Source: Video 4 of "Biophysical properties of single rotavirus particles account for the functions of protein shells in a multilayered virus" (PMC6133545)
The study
Rotavirus has three concentric protein shells. The authors purify triple-, double- and single-layered particles and probe individual ones in liquid with an AFM tip, by single deep indentations and by repeated low-force loading ("mechanical fatigue").

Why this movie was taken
It is the fatigue test of one single-layered particle (SLP), the inner VP2 shell alone (nominal height 55 nm), made by stripping the outer layers. The particle sits on graphite in calcium-containing TNC buffer. The imaging itself is the treatment: the tip presses every pixel at 60-70 pN in each scan. Left: AFM topography, with no fluorescent marker; brighter colours appear to be higher. White arrows mark the line used for the height profile on the right (nm). The black curve appears to be the current scan, grey curves earlier ones. Caption: seven frames in about 18 min (roughly 2.6 min each), 2.3 nm per pixel; the file shows about five distinct images, many repeated. No clock or scale bar visible.

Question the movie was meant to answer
How do the shape and height of a single-layered particle respond to repeated low-force loading?

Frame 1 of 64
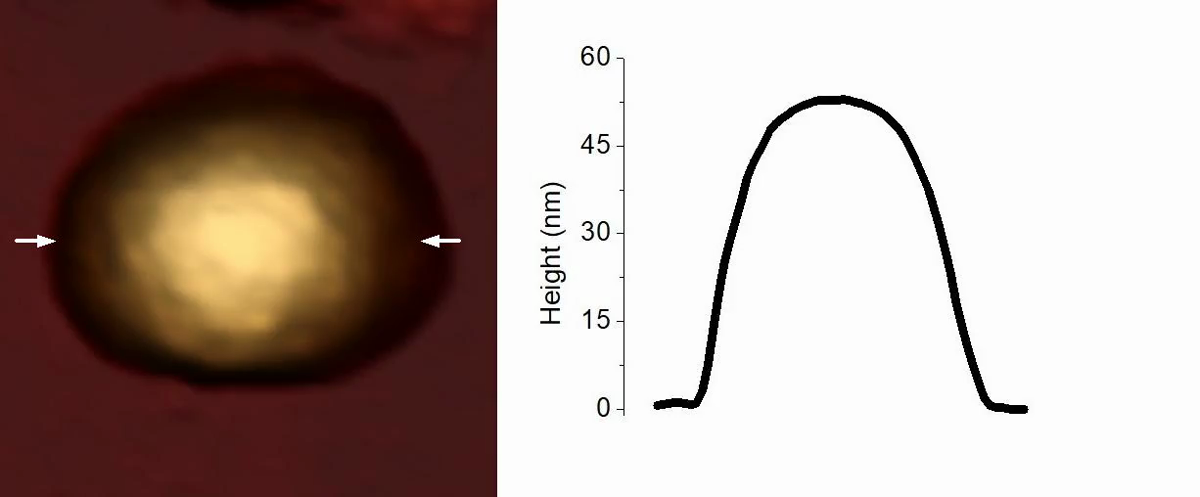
The particle is an intact VP2 shell, the innermost of rotavirus's three protein layers, standing almost at full height before repeated loading has visibly affected it. From structural work, 120 VP2 copies pair into 60 asymmetric dimers that tile a thin icosahedral shell. In the virus this shell encloses the double-stranded RNA segments and anchors the polymerase complexes inside its fivefold vertices. It normally works under a thick VP6 layer: on entry the virus sheds its calcium-stabilised VP7/VP4 coat, and the remaining double-layered particle transcribes its genome. Here VP2 has lost that support, so the test asks how well its subunit contacts alone survive many small pushes of 60-70 pN, each well below a single breaking indentation.

At this scan the shell rises to about 53 nm, close to the nominal 55 nm, and its profile is a continuous dome without a dent or missing cap. The small deficit could reflect slight flattening by adsorption to graphite or by the tip, or normal variation. The tip's own width broadens the flanks, so height is the safer measure of integrity. The faint lumps on top are too coarse to identify as VP2 subunits, and topography cannot tell whether RNA remains inside.

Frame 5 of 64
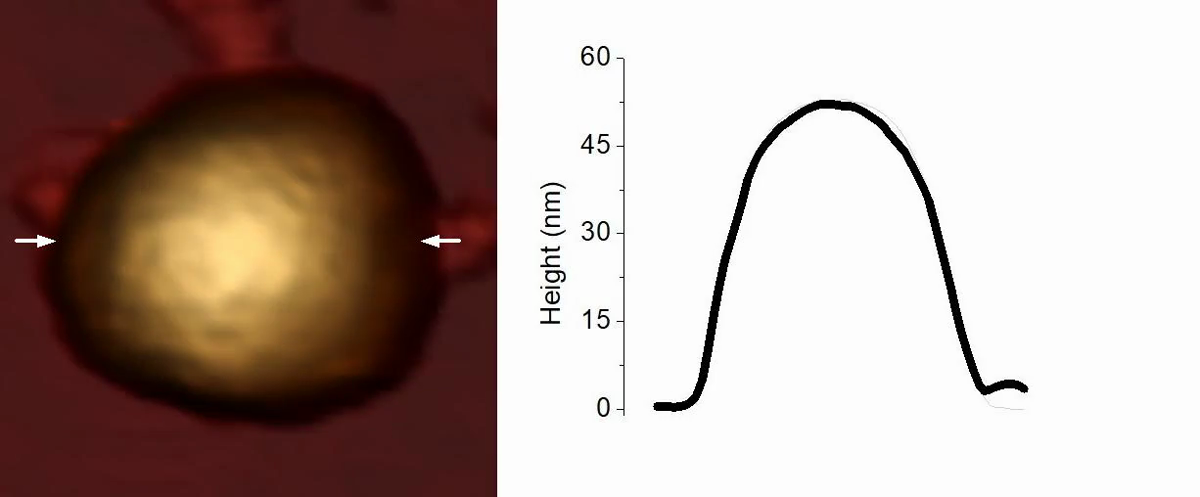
The VP2 shell withstands what is probably one further scan of small pushes with almost no loss of height: the dome peaks near 52 nm, against about 53 nm before, and stays continuous. A difference of about 1 nm is within what scan-to-scan variation could produce. One shoulder sits up to about 3 nm below the earlier trace and the outline is less regular, so subunits there may have shifted or the shell tilted slightly. With no collapse, most VP2–VP2 contacts must still be holding and spreading the load around the shell.

The clearer change lies on the graphite, where low material now touches the particle's base in several places and stands about 4 nm high where the profile crosses it. That is roughly the thickness of a VP2 layer, so it could be shed subunits. Low material already lay at the edge of the field in the first scan, however, so it may have been pushed in from outside; escaped RNA or protein picked up from the buffer would also fit. The nearly intact dome argues against large-scale loss.

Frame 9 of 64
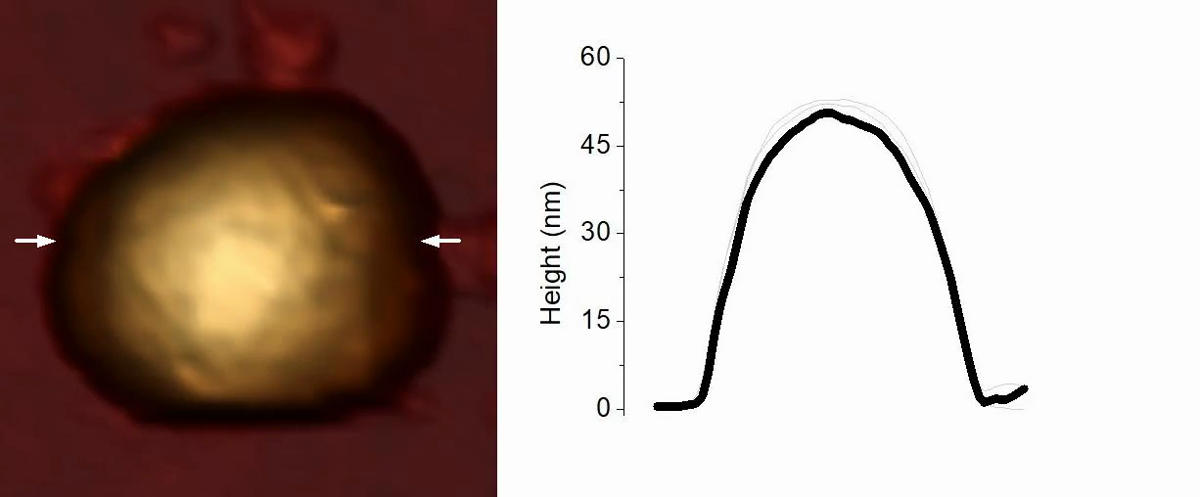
The VP2 shell is probably beginning to yield, though its roof shows this better than its height does. The top has become uneven, with a small high cap, shallow creases and a raised knob on one flank, while the dome keeps its footprint and has no hole. Probably some VP2-VP2 contacts have loosened and do not fully re-form between scans, letting groups of subunits tilt or sink while their neighbours still carry the load.

Along the profile the peak falls to about 51 nm and both shoulders sink about 4-5 nm below the first trace. That is a second drop in the same direction, but the particle has also shifted or rolled a little, so the fixed line now passes beside the highest part of the dome instead of over it. The true loss of height may therefore be only 1-2 nm, and a roll could also alter the relief and outline. Slow wear is likely but not yet proven.

The low material on the graphite has rearranged, and one piece now lies apart from the shell. It is therefore loosely held and probably swept about by the tip, but its identity remains open.

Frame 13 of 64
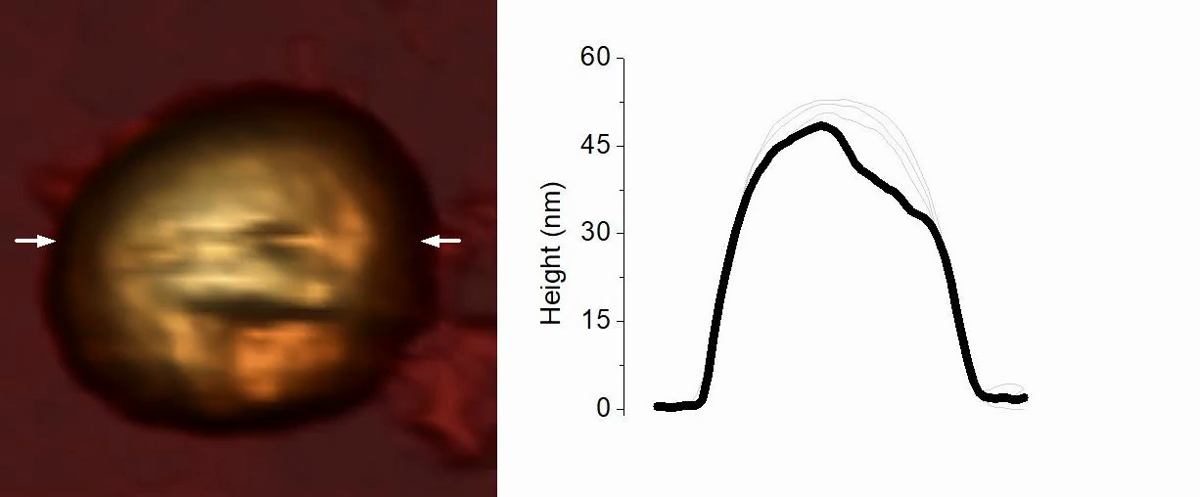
The VP2 shell has gone from subtle wear to local failure. Along the profile, one flank still stands near its earlier traces while the other side of the roof has dropped by up to about 8 nm since the last displayed scan, leaving a stepped slope. A deep crevice crosses the roof beside this line, and the sector beyond it lies lower still, probably by 10 nm or more. These drops exceed the few-nanometre thickness of a VP2 layer, so subunits there have probably been pushed inward or lost. The profile peak falls only to about 48 nm, and the steep side walls and footprint persist, so the lower shell still stands.

Probably contacts weakened in earlier scans gave way together, and their neighbours then carried more load. The streaks and the crevice's straight edge run along the scan direction, so the roof probably moved or gave way while the tip was crossing it; the crevice's exact shape is uncertain.

A larger patch of low material now lies on the graphite beside the damaged side, as expected if VP2 is being shed. Most of the material seen earlier on another side is gone, though, so some of this may have been swept there, and released RNA remains possible.

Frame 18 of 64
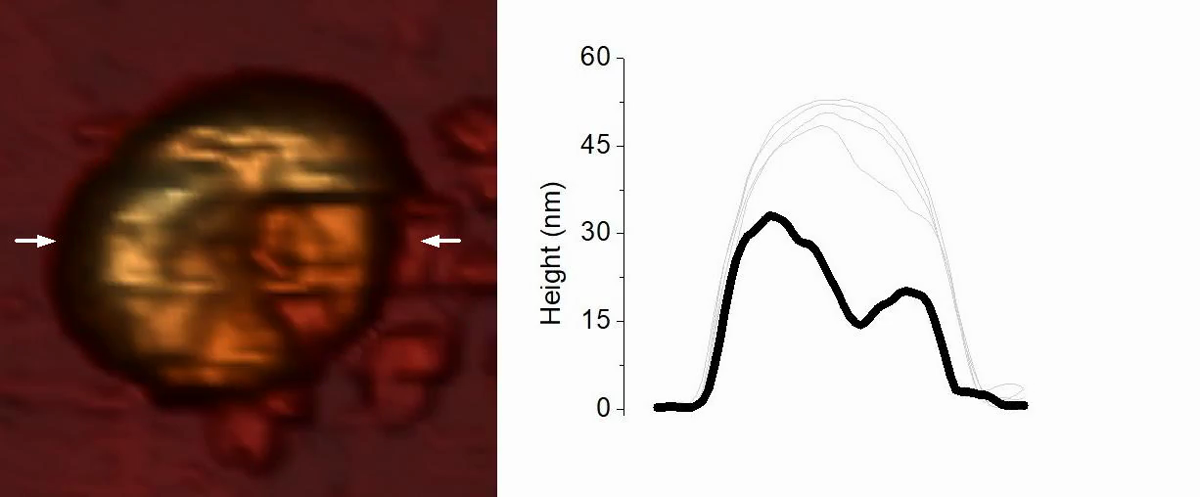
The VP2 shell has collapsed: most of its roof has caved in, and what remains is an open, broken cup with a very uneven rim. Along the profile the highest point drops from about 48 to 33 nm, and between two surviving stumps of wall a cavity reaches down to about 14 nm, nearly 30 nm below the previous surface. Away from that line one arc of wall stands taller, probably at 40 nm or more, so 33 nm is not the height of the whole remnant. The profile peaks went 53, 52, 51, 48, then 33 nm under nominally the same force, so damage seems to accelerate, provided no scans were left out before this last step. Probably each lost contact shifts load onto its neighbours until a closed dome, stiff because of its curvature, becomes a ring of free edges that bends easily.

The collapse is lopsided. The side that failed first is now lowest, at about 20 nm on the profile, and its base has drawn in, while the opposite wall stays steep and holds its place on the graphite. More fragments lie around the base, making shed VP2 likelier. The cavity floor could be fallen roof, residual RNA or polymerase, or simply the tip's limited reach.

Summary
VP2 forms rotavirus's innermost shell. From structural work, 60 asymmetric VP2 dimers close into a thin icosahedral dome that normally sits under VP6. Here the bare shell depended on its VP2-VP2 contacts alone while the tip pressed it at 60-70 pN in every scan. The movie shows five of the seven scans in the caption, so the times below, which assume consecutive scans about 2.6 min apart, are the earliest possible. The shell began as a smooth dome of about 53 nm (frame 1, 0 min). It held about 52 nm while low material appeared at its base (frame 5, about 2.6 min), then read about 51 nm along the profile line, with creases on its roof (frame 9, about 5 min). By frame 13 (about 8 min) one side of the roof had dropped by up to 8 nm along the profile, and by more beyond a crevice, and the profile peak stood at 48 nm. By frame 18 (about 10 min, at most about 18) most of the roof had caved in, leaving a broken cup with a cavity reaching down to 14 nm, a 33 nm wall on the profile and a taller arc of wall beside it. Probably contacts failed locally and passed their load to neighbours until the dome lost the stiffness of its closed curvature. After that the file replays the same scans, so the dome's return is not recovery.

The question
Repeated low-force loading is followed first by slight wear of the VP2 shell and then by its collapse. The profile falls by only about 1-2 nm per displayed scan while the dome stays continuous (frames 1, 5, 9), and part of that comes from the dome's highest point moving off the profile line. One side of the roof then fails (frame 13), and the centre caves in while some outer wall stands (frame 18). The movie answers clearly for this particle, through both profile and topography. It answers only partly for single-layered particles in general: it follows one shell and has no unloaded or lower-force control. Spontaneous ageing on graphite is therefore not excluded, and the exact timing is uncertain. In the study's companion recording of one double-layered particle at the same nominal force, the profile peak took 17 scans to fall from about 55 to 33 nm, which fits a protective role for VP6, but that compares single particles.

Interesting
First, low material gathers at the base by frame 5, before any clear height loss. Some already lay at the edge of the field in frame 1, so it need not come from this shell. It could be VP2 lost from unscanned lower flanks, leaked RNA, or material swept in from the surroundings. Confidence that it precedes collapse is high; its identity and origin are unknown. RNase treatment, purified VP2 controls and a wider view before loading could test this.

Second, failure is lopsided: the side that sinks in frame 13 is the lowest wall in frame 18, while the opposite flank keeps its slope. A pre-existing defect, perhaps from stripping, could seed the damage; in adenovirus under the same kind of loading, lost vertices seed cracks (PMC3595926). Scan direction or particle orientation could also bias it, and the straight, streaked edges suggest that the roof moved during the scans. Confidence is moderate. Rotating the scan direction and comparing many oriented particles would help.

Third, the base does not spread as the roof falls: it draws in on the damaged side, though a lower wall also looks narrower to a blunt tip. The roof breaks into block-like pieces. Groups of VP2, possibly the decamers around fivefold vertices, may fail as units while graphite anchors the rest of the base. Confidence is low, because scan streaks blur the edges. Faster, higher-resolution AFM and measurement of fragment volumes could test it.

